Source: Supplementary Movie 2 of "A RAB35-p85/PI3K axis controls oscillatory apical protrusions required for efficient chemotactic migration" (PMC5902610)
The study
The authors change the level or activity of the small GTPase RAB35 in cultured cells, mainly mouse embryonic fibroblasts (MEFs), and study circular dorsal ruffles (CDRs: ring-shaped, actin-rich protrusions on the upper cell surface), uptake of fluid and cell migration.

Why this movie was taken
To score CDR formation at different RAB35 levels in cells kept in complete medium with no added PDGF, the growth factor used elsewhere in the study to trigger CDRs. Three panels side by side, labelled in the frames: left, control MEFs (Ctrl); middle, MEFs expressing HA-tagged RAB35 (HA-RAB35; doxycycline-inducible human RAB35); right, MEFs with Rab35 silenced by siRNA (siRab35). Phase contrast in grey, with no fluorescent marker. One picture every 30 s for about 1 h; the printed clock runs from 00:00 to 00:59 (read as hours:minutes). Scale bar 50 µm. No arrows or labels mark CDRs in the two frames seen.

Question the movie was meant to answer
Does the level of RAB35 affect whether, and how often, CDRs form over an hour without added growth factor?

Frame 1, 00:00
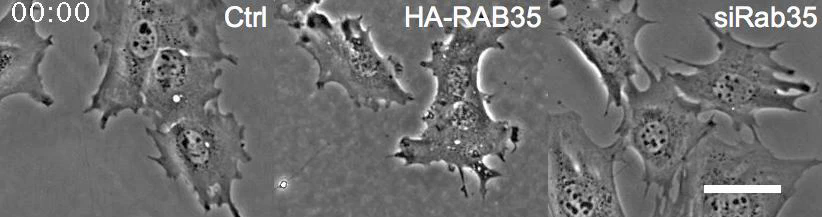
These fibroblasts are spread on their substrate, where actin pushes out the edge and adhesions hold it. On the upper surface, actin can also build a circular dorsal ruffle (CDR). In other work, growth-factor receptors activate PI3K and Rac, Arp2/3-branched actin raises a ring of membrane, and the ring contracts and closes within minutes, often taking in fluid and receptors as macropinosomes. RAB35 is a GTPase switch at the plasma membrane and endosomes, known to govern recycling and to influence actin and phosphoinositides. The experiment raises or lowers it without added PDGF, though complete medium normally carries serum growth factors, so the basal drive is probably low rather than absent.

At the start, cells in all three conditions are attached and spread, with intact nuclei and concave edges strung between pointed, anchored corners. None carries an unmistakable large dorsal ring. The HA-RAB35 cells have phase-dense, thickened patches at several corners, probably membrane folded up in peripheral ruffles, and small ring-like profiles near the margin that could be vesicles, macropinosomes or small ruffles. Similar dense tips appear on one siRab35 cell, so ruffling at the edge is not exclusive to extra RAB35. A ring that opens and closes over minutes would be the clearest CDR, but in other fibroblasts CDRs can also stall near the cell edge, break into arcs or decay without closing [PMC4289068], so an incomplete ring does not rule one out.

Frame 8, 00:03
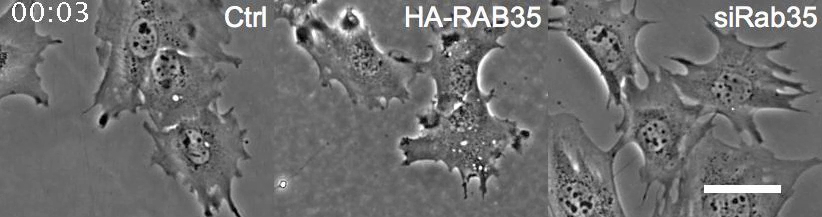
The HA-RAB35 cells are remodelling their edges vigorously. In the left cell, a phase-dense fold on one flank opens into a thin lamella that crosses roughly 15 µm of bare substrate and reaches its neighbour by about 2 minutes; its front then thickens and folds again. That speed fits a Rac- and Arp2/3-driven sheet, though neither is imaged here, and supports reading the dense patches as peripheral ruffles. Other folds on the same cell gather into a rounded, dense protrusion that has a pale centre by 00:03, perhaps a curled ruffle or cup. It sits at the edge and has not been seen to close, so I would not call it a CDR. The neighbouring cells also raise dense, shifting folds.

Control cells mainly show a darkening, narrowing tip, and in siRab35 the dense tips thin while the spread shape persists. Extra RAB35 may favour membrane protrusion, but a few cells over three minutes cannot establish that.

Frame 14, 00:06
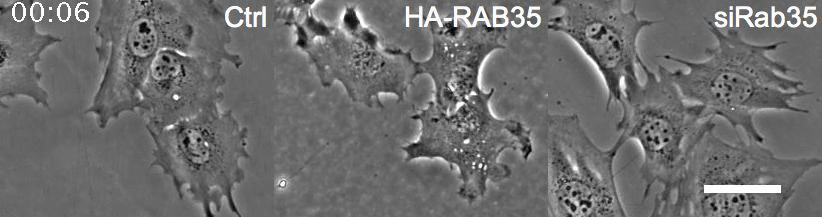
The HA-RAB35 cells keep cycling membrane through ruffles: actin probably lifts a sheet, which folds back and is absorbed within minutes. Where the two right-hand cells meet, a dense fold grows, rears up by about 00:04 as a crumpled, bright-edged sheet some 15 µm across, then breaks into dense clumps and small ring-like remnants that have largely flattened by 00:06. The remnants could be closing cups taking up fluid or just curled membrane; no vesicle can be followed inward. This is at the cell margin, without one coherent contracting ring, so I would still call it a peripheral ruffle rather than a CDR.

The left cell's cup-like protrusion loses its pale centre within about 30 s and stays as dense folds, weakening the idea of a cup. Its contact with the neighbour persists, while the lowest cell spreads lamella between its spiky tips.

A control cell's dense tip also unfolds, so this behaviour is not unique to extra RAB35. The siRab35 cells barely change, and no CDR is evident in any condition.

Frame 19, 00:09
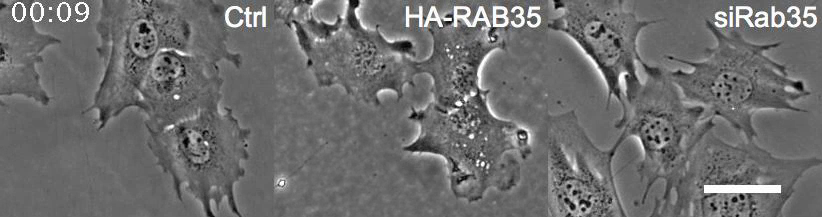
The HA-RAB35 cells now ruffle on their upper surface as well as at their edges, giving the first candidates for small CDRs. In the upper cell of the joined pair, a wavy dense fold about 13 µm long appears inward of the margin by 00:08. Within about a minute it crumples into a nearly closed outline, then a 6 µm curl with a bright centre. Inward contraction at this pace fits an actin-rich ring drawing together, but the label partly hides its origin and it never forms a smooth, complete circle. A C-shaped fold near the border with the lower cell forms and flattens by 00:09.

At the lower cell's right corner, a ruffle rolls into a ring about 7 µm across, still open or freshly sealed: probably a macropinocytic cup, though no uptake is visible. The same cell's lowest lamella broadens, then folds.

Control cells change at their tips, and the middle one also raises a small curved fold, about 7 µm across, just inside its margin beside the lower neighbour; it forms at 00:07 and is gone within about 2 minutes, so unmodified cells can ruffle away from their tips too. One siRab35 cell forms dense tips again, so silencing has not abolished peripheral ruffling.

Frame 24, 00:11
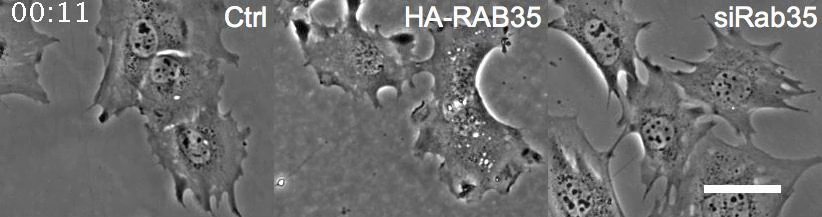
The HA-RAB35 cells keep ruffling, and some folds now run a full cycle. Beside the border of the joined pair, a dense fold gathers into a clump, becomes a ring about 5 µm across by 00:10, and is gone about a minute later, with phase-bright spots nearby. That fits a small dorsal ruffle or cup closing, perhaps with fluid uptake, but bright vesicles already lay there, so I cannot tie one to it.

On the lower cell's upper left flank, two dense spots open by 00:11 into a complete round outline about 12 µm across, as expected if actin assembly spreads outward from a small focus. It lies just inside the margin, so it could be a small CDR or the folded rim of a new lamella; its outer wall darkens within 30 s and closure is not yet seen.

The upper cell's curl reopens into a ragged sheet at the corner, then crumples into fragments, which weakens my reading of it as a contracting CDR. The lower cell's corner ring flattens and collapses within about a minute without a trackable vesicle. The cusp where the pair meet is drawn in, leaving one smooth arc, probably edge tension after a local anchor released.

A control tip condenses into a dense knob; siRab35 tips thin again. Neither shows a CDR.

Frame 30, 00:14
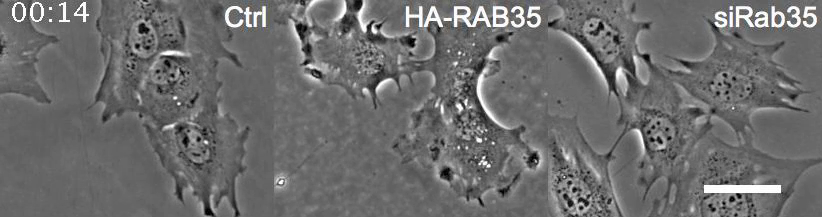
A control cell now gives the first well-placed CDR candidate. On the upper surface of the middle cell, between its nucleus and the lower neighbour, folds outline an oval about 16 by 12 µm at 00:12. The ring breaks into two dense arcs, which merge and travel roughly 15 µm across the cell as one fold by 00:14, and a small phase-bright vesicle appears on its track at 00:14. In phase contrast of stimulated fibroblasts, macropinosomes released from ruffles look like this [PMC4689489], so this is probably a dorsal ruffle wave taking up fluid. Serum drive alone evidently suffices.

The HA-RAB35 cells keep protruding, and more of their folds gather into compact, phase-dense rosettes. Around the lower cell of the joined pair, corner sheets crumple into clumps roughly 8 to 11 µm across within 30 to 60 seconds, and the lowest one then fades while a new one appears nearby. The right corner's clump shows a paler centre around 00:13, then tightens around a bright spot. On the left flank, which spreads about 10 µm outward, the 12 µm outline opens into lamella rather than closing. A fold there moves inboard and draws into a ring about 6 µm across with a bright centre at 00:14, before splitting in two: a second small dorsal candidate. The left cell's corner fold becomes an elongated, pale-centred loop, unresolved.

The siRab35 cells remain spread and quiet.

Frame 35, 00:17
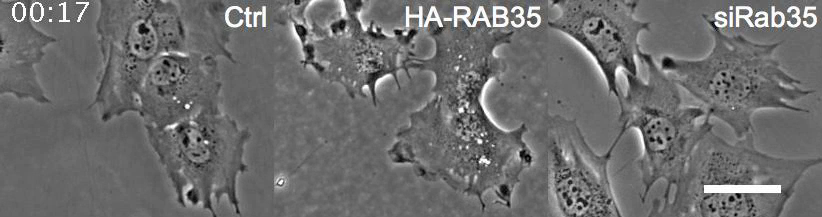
The HA-RAB35 cells turn membrane folds over quickly, and the lower cell of the joined pair now does so well inside its left flank. By about 00:15 wavy folds there outline a loose, broken ring some 20 to 25 µm across. They gather into dense clumps over the next minute, and by 00:17 the interior is smooth, leaving a folded, pale-centred corner at the margin. This is a large CDR-like candidate, but the pieces never join into a continuous ring or close on a visible vesicle, so merging dorsal ruffles are as likely. In the upper cell, a lamella over the concave right edge folds along its front, is drawn back and flattens within about 2 minutes, as expected if actin support is lost. The rosette at the lower left unravels, while the right corner's persists.

In the middle control cell, the travelling dorsal fold disappears by 00:15 and leaves a second, larger phase-bright vesicle at its end. The new vesicles stay in place as the surface smooths, which supports uptake by macropinocytosis, although no fluid tracer proves it. Another control cell builds a dense ruffle at its lower tip.

One siRab35 tip abruptly thickens by 00:17, without a CDR.

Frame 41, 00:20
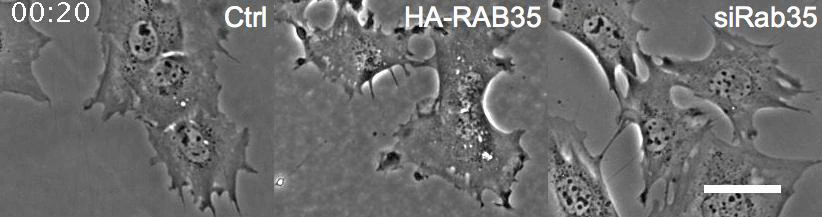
The HA-RAB35 cells keep recycling membrane through ruffles while the lower cell of the joined pair pushes out its left corner. The folded corner first outlines a loop about 15 µm across, its pale centre then darkens and breaks up, and new folds reopen as the tip advances roughly 8 µm by 00:19. Repeated reopening argues against a single cup closing and for renewed actin-driven protrusion, with the sheet folding back each time. Farther up the same flank, a short dense fold becomes an open loop about 11 µm across at the concave edge by 00:20. It could be a small ruffle ring or a fresh lamella with a folded rear; whether it contracts will decide. The right corner's rosette loosens, so it was not a stable structure.

The control tip's ruffle unfolds within about a minute. In siRab35, the contact between two neighbours gives way and the gap widens, probably through local adhesion release and contractile tension, so these cells remain motile. Neither shows a CDR.

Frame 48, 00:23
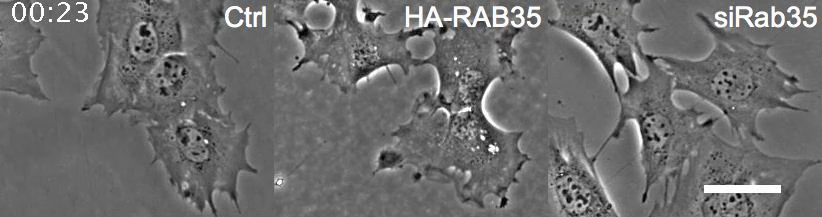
The HA-RAB35 cells show contractile rearrangement alongside their ruffling. In the left cell, one of two thin spikes spanning the concave edge is almost gone within about 30 s near 00:22, leaving a smoother arc, while the other persists. This probably reflects a retraction fibre losing its anchor and recoiling under edge tension.

In the joined pair, the 11 µm loop on the lower cell's flank narrows around a pale centre and collapses into a dense band within about a minute, by 00:21. After the band breaks up, a new pale-centred ring of folds about 14 µm across stands at the same edge by 00:23. Collapse and regrowth at one site fit recurrent CDRs at a local hot spot of actin assembly, though repeated marginal folding would look similar and no vesicle follows. Meanwhile a phase-bright seam sharpens across the pair, ending in a notch just above the lower cell's nucleus, so the two cells are probably drawing apart or steepening along their border. The upper cell's right corner ruffles again, then largely flattens, while the lower cell's left corner stays folded.

A control tip raises a dense ruffle at about 00:22 that soon shrinks. In siRab35, a fold beside the new gap thickens and thins, so silenced cells still ruffle there. Neither shows a CDR.

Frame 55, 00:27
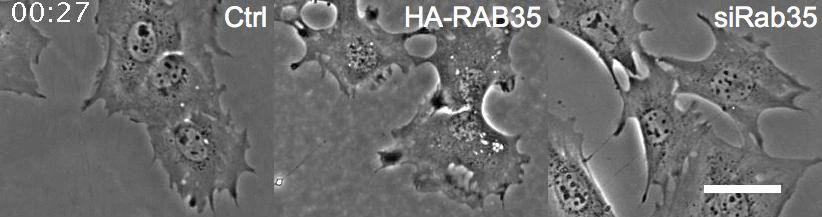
The left HA-RAB35 cell switches a taut, concave edge into an actively protruding one. Its remaining long spike is gone by about 00:24, and at the same moment a dense fold appears at the stub of the spike lost earlier. Within about 3 minutes this small patch spreads into a folded sheet along nearly 30 µm of edge, filling the concavity. Local Rac and Arp2/3 activation probably overcame edge tension; whether losing the fibre helped cannot be told, since both changes fall within one 30 s interval.

In the joined pair, the ring of folds on the lower cell's upper left flank gathers into a dense clump about 8 µm across by 00:24, loosens again, then packs by 00:26 into a darker clump beside the bright seam. The first inward gathering fits a small CDR drawing together, but the reopening shows that it did not close for good. Near that cell's lower margin, wavy folds now lie inboard of a smoother lamella. They are probably dorsal ruffles, and a CDR candidate, but form no continuous ring.

Control cells barely change. In siRab35, the fold beside the gap thins and the gap's edges smooth, so edge remodelling continues there without a CDR.

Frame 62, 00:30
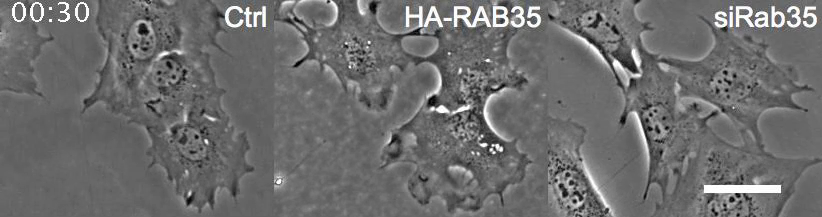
The HA-RAB35 cells keep turning edge folds into lamella, and one sheet now carries the most complete ring so far. On the lower cell's bottom margin, the inboard folds shift toward the advancing front and smooth; at 00:30 a closed oval ring about 15 by 18 µm appears on the lamella beside them. It touches the margin, where actin rings of this kind could be CDRs, but within 30 s its inner wall is reduced to a short dense curl, so contraction is not yet shown. The left cell's new patch pushes farther into bare space, then its front folds into a curved, dense rim by 00:29. The upper cell's right-corner loop flattens into a sheet, crumples around a bright centre near 00:29, then disperses, perhaps a cup or only trapped folds. The clump beside the bright seam rounds into a compact knob and persists, unlike the quick ruffles.

The middle control cell forms another dorsal ring. At 00:30 a faint ring about 10 µm across appears in the region its earlier folds crossed, and within about 30 s it has broken into two dense branches without yet shrinking. Fainter folds arise at the same time farther along the cell, near the lower neighbour.

In siRab35, a thin tether between neighbours disappears, probably by detachment, and folds still come and go beside the gap.

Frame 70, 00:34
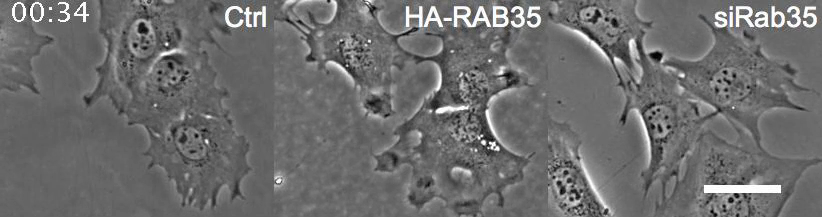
The middle control cell completes a small CDR. Its broken ring draws into a clump about 8 µm wide at 00:31, and 30 s later a phase-bright vesicle stands where no vesicle lay before, at the end of the last dark fold. The fold is gone by 00:32 while the vesicle stays through 00:34. Inward closure followed by a lasting vesicle fits macropinosome formation, although no fluid tracer proves uptake.

The HA-RAB35 cells repeatedly gather sheets into rosettes and reopen them. On the lower cell's bottom margin, the large oval loses its inner wall by 00:31 instead of contracting, so it decays rather than closes. Near the same margin a second, smaller ring about 10 µm across forms at 00:31, condenses within a minute into a dense clump about 8 µm wide, then spreads into a band: a CDR candidate that does not clearly seal. The lower cell's left-corner loop condenses, shifts, then reopens. In the left cell, the new lamella's lateral folds bunch inboard at about 00:32, move back to the front as two clumps, then merge by 00:34 into one dense rosette about 16 µm across, while the edge beside it turns smooth and taut. Protrusion has probably lost to edge tension except at this patch. The knob beside the bright seam disperses by about 00:32.

In siRab35, one upper tip builds a dense knob from about 00:32, without a CDR.

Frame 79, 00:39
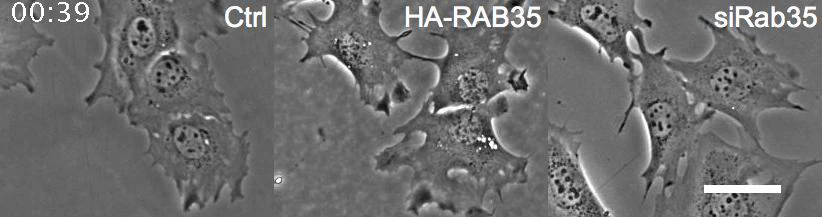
The HA-RAB35 cells convert compacted ruffles into new protrusion. The left cell's rosette flattens briefly, then by 00:36 condenses into a very dense, bright-edged mass about 16 µm long, probably membrane reared off the substrate as the tip draws back. Folding next runs up the flank, reaching about 24 µm by 00:38, then splits by 00:39 into two clumps some 13 µm apart, one at the tip, the other over new lamella. Splitting outward is the opposite of a contracting CDR and suggests that actin assembly spread along the edge.

In the joined pair, the upper cell's right corner crumples into a star-shaped clump with a bright centre around 00:38, perhaps a cup, while a small fold at the notch broadens into lamella. The lower cell's bottom rosette unfolds and a denser one replaces it.

The middle control cell ruffles again at its hot spot. At about 00:37 a curved dense fold forms over the vesicle left by the last ring, and by 00:38 it has drawn into a ring about 7 µm across with a pale centre, which shrinks to a dot about 3 µm wide by 00:39. That fits another small CDR closing. In siRab35, the tip knob thins, with no CDR evident.

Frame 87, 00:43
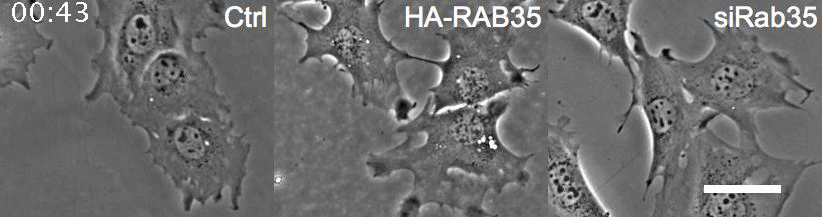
The left HA-RAB35 cell turns its two ruffle clumps into a directed advance toward the joined pair. The clumps gather into one dense fold, which flattens by about 00:40 into a lamella extending into the gap; by 00:41 its tip has crumpled again, and it stays dense to 00:43, roughly 10 µm ahead of the earlier inner clump and almost at the neighbour. The edge behind it becomes a smooth arc, probably because protrusion is confined to this tip while tension shortens the rest.

At the joined pair's notch, the fold on the young lamella curves into an oval outline about 10 µm across by 00:42 and is still dense at 00:43. This is a new CDR candidate, but its closure is unresolved. The upper cell's star-shaped clump collapses into branched spikes without a traceable vesicle, weakening the cup reading. The lower cell's corner and bottom keep refolding.

In the middle control cell, a phase-bright vesicle appears at 00:40 exactly where the small ring had shrunk to a dot, and it persists. This supports reading that ring as a CDR that closed and took in fluid, with the vesicle becoming visible about a minute after the fold faded. In siRab35, one upper tip builds a persistent dense knob from about 00:41 and another cell's outer corner refolds, without a CDR.

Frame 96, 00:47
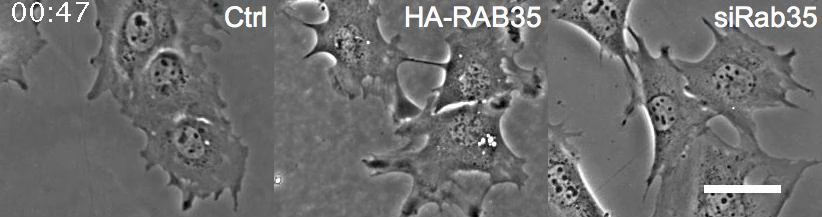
The HA-RAB35 cells again turn spikes into sheet. At the upper cell's right corner the branched spikes curl and thicken; by about 00:46 lamella fills the space between them, then crumples within a minute into dense clumps. Branched actin probably pushed membrane out between the anchored spikes before the sheet lost support and folded back.

Farther up that flank, faint folds appear at 00:44, outline a loose loop roughly 20 µm long by 00:46, then gather by 00:47 into a dense clump about 12 µm long. This fast inward gathering makes it a CDR candidate, but it lies at the margin, partly behind the label, without a smooth ring or visible uptake. The notch oval compacts near 00:45, then regains a paler centre, so it has not closed, which weakens that candidate.

The left cell's dense tip flattens into a triangular lamella beside the joined pair, possibly touching it. Control tips change only slightly, and the siRab35 knob lasts until about 00:46, then thins; neither shows a CDR.

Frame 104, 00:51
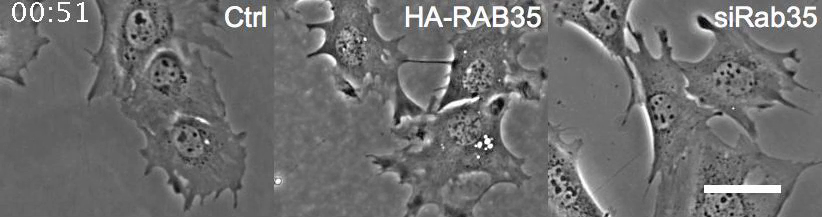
The left HA-RAB35 cell folds its lower lamella and loses it within about 2 minutes. Its scalloped sheet is nearly smooth at 00:49, then wavy dense folds rise well inboard, close to the nucleus. They shift toward the margin, line one side of the sheet by 00:51, and collapse into a bright-edged clump about 14 µm long as the edge draws in. The folds probably began as dorsal ruffles, but outward gathering without a complete ring argues against a closing CDR; membrane more likely reared up as tension pulled the sheet back.

In the joined pair, the clump gathered on the upper cell's flank disappears by about 00:48, leaving no new vesicle, so that candidate ran from loop to nothing in about 4 minutes. In the lower cell's bottom bridge, scattered folds gather by 00:48 into a pale-centred ring about 13 µm long, which becomes one clump and then spreads as lamella along the margin: a dorsal ruffle feeding protrusion rather than sealing. The left corner packs into a dense dot by 00:49, leaving splayed spikes, then loosens as new folded lamella grows along the flank below. At the notch, the oval fold thickens into a rounded, dense rosette, still without proven closure.

In siRab35, one upper tip swells into a dense club by 00:51, so strong edge ruffling survives silencing. Controls change only at their tips; neither shows a CDR.

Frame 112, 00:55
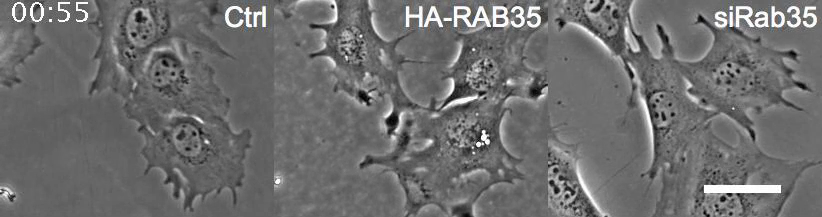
In the HA-RAB35 joined pair, two rings close within about 2 minutes of each other. At the notch, the rosette, an oval of about 10 by 13 µm with a paler centre at 00:52, compacts within about a minute, shrinks to a small dot by 00:54 and is then gone. At the upper cell's right corner, a curved fold becomes a double-walled oval of about 11 by 15 µm at 00:53; 30 s later it is a dense clump, then a round, bright-centred profile about 6 µm across, before new folds cover it at 00:55. Inward contraction at this pace fits CDRs closing as their actin rings collapse, and these are the clearest HA-RAB35 examples. My earlier doubt about the notch weakens, but no lasting vesicle can be tied to either, so uptake is unproven.

Near the lower cell's bottom left margin, a clump opens at 00:54 into an oval ring about 13 by 22 µm, which then spreads with a scalloped wall instead of closing. The left cell's reared clump flips between dense folds and a bright crest while sliding about 12 µm along the margin toward the lower tip, which swells into a dense knob about 9 µm wide as a clearer gap opens between it and the pair. The strand to the upper cell thins sharply, probably as it is stretched or detaches.

In siRab35, the upper club thins while a lower tip condenses. Controls change little; neither shows a CDR.

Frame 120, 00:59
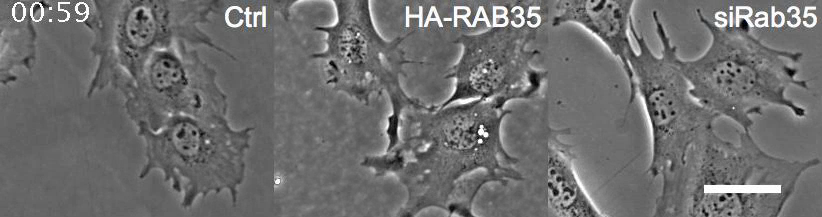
The control cells end with another CDR candidate. At 00:58 a small irregular ring about 10 µm across appears inside the middle cell, near the end point of its first travelling fold; it becomes a branched dense fold, then a curved one. The movie stops before closure can be judged.

In the HA-RAB35 lower cell, the scalloped oval crumples into dense folds at 00:56. Next to it, at the left corner, folds outline a pale-centred loop about 15 µm across at 00:57 and gather within about 30 s into a rosette about 10 µm wide, then loosen, so it contracts like a CDR but does not seal. The left cell moves its ruffling up its flank: the reared clump flattens by 00:57 as a wavy crest rises closer to the nucleus, curves into an open U about 12 µm across, then breaks apart, so it is not a closing CDR. Its dense lower tip elongates to about 20 µm and reaches the lower cell.

In siRab35, dense tips persist, thicken or shrink, without a CDR.

Over the hour, HA-RAB35 cells form rings and ruffles most often, one control cell forms a few small dorsal rings, some followed by vesicles, and siRab35 cells form none. This fits RAB35 promoting CDRs under weak serum drive, but a few cells per condition cannot establish frequency.

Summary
Fibroblasts balance actin-driven protrusion against adhesion and edge tension; unsupported lamellae fold into ruffles, and dorsal actin rings can contract and close. Growth factors, PI3K, Rac and Arp2/3 drive this in other work, but none is imaged here. HA-RAB35 cells ruffled from the start, crossed gaps by 00:02, folded membrane inboard from about 00:08, and repeatedly formed ring-shaped folds 5–20 µm across, mostly near corners and margins (00:10, 00:11, 00:14, 00:20–00:24, 00:30–00:32, 00:54, 00:57). Many reopened, decayed or spread into lamella. The clearest closures were at the joined pair's notch (00:42–00:54) and the upper cell's corner (00:53–00:54). The left cell filled a concave edge with lamella at 00:24–00:27, then reached toward the pair. One control cell made dorsal rings or travelling folds at 00:12–00:15, 00:30–00:32, 00:37–00:39 and 00:58; the first three left new phase-bright vesicles, probably macropinosomes. siRab35 cells lost contacts and remodelled around 00:20–00:30, and their tips still ruffled, but they showed no CDR candidate.

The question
Partly. Ring-shaped folds were most frequent with HA-RAB35, occasional and small in one control cell, and absent after silencing, where ruffling stayed at edges and tips (00:51). This ordering fits RAB35 promoting CDRs under weak serum drive, and suggests that silencing spares peripheral ruffling. The count depends on the criterion. In a companion actin-labelled movie of this study, RAB35-induced cells carry similar rings near their margins, and other fibroblasts' CDRs can stall at edges or decay without closing [PMC4289068]; on that view many HA-RAB35 rings count and the difference is large. If lasting vesicles are required, only the control events qualify. With a few cells per condition, unmarked actin and different crowding and free edge, the movie cannot establish frequency or show that RAB35 is required.

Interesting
1. Phase-bright vesicles are scattered through the lower HA-RAB35 cell at 00:11, then cluster to one side of its nucleus by 00:17, with a few large ones at 00:59. They may be macropinosomes moving inward and fusing; lipid droplets are an alternative. The clustering is clear, its identity uncertain. Fluorescent dextran, a lipid-droplet dye and LAMP1 would distinguish them.

2. Control dorsal folds recur inside the same cell, between its nucleus and lower neighbour (00:07, 00:12, 00:30, 00:37, 00:58), and three leave a vesicle that appears abruptly and lasts 5–15 minutes. This may mark a local signalling hot spot, perhaps linked to the contact. Recurrence is clear in this cell, its cause is not. Map events over many hours with PI3K and actin reporters and dextran, in isolated and touching cells.

3. The left HA-RAB35 cell's taut edge starts protruding at the stub of a lost spike (00:24–00:27), in the same 30 s that a second spike disappears. Adhesion remnants may seed Rac activity, or tension loss may permit it. The site is clear, causality is not. Laser-cut spikes while imaging a Rac sensor and paxillin.

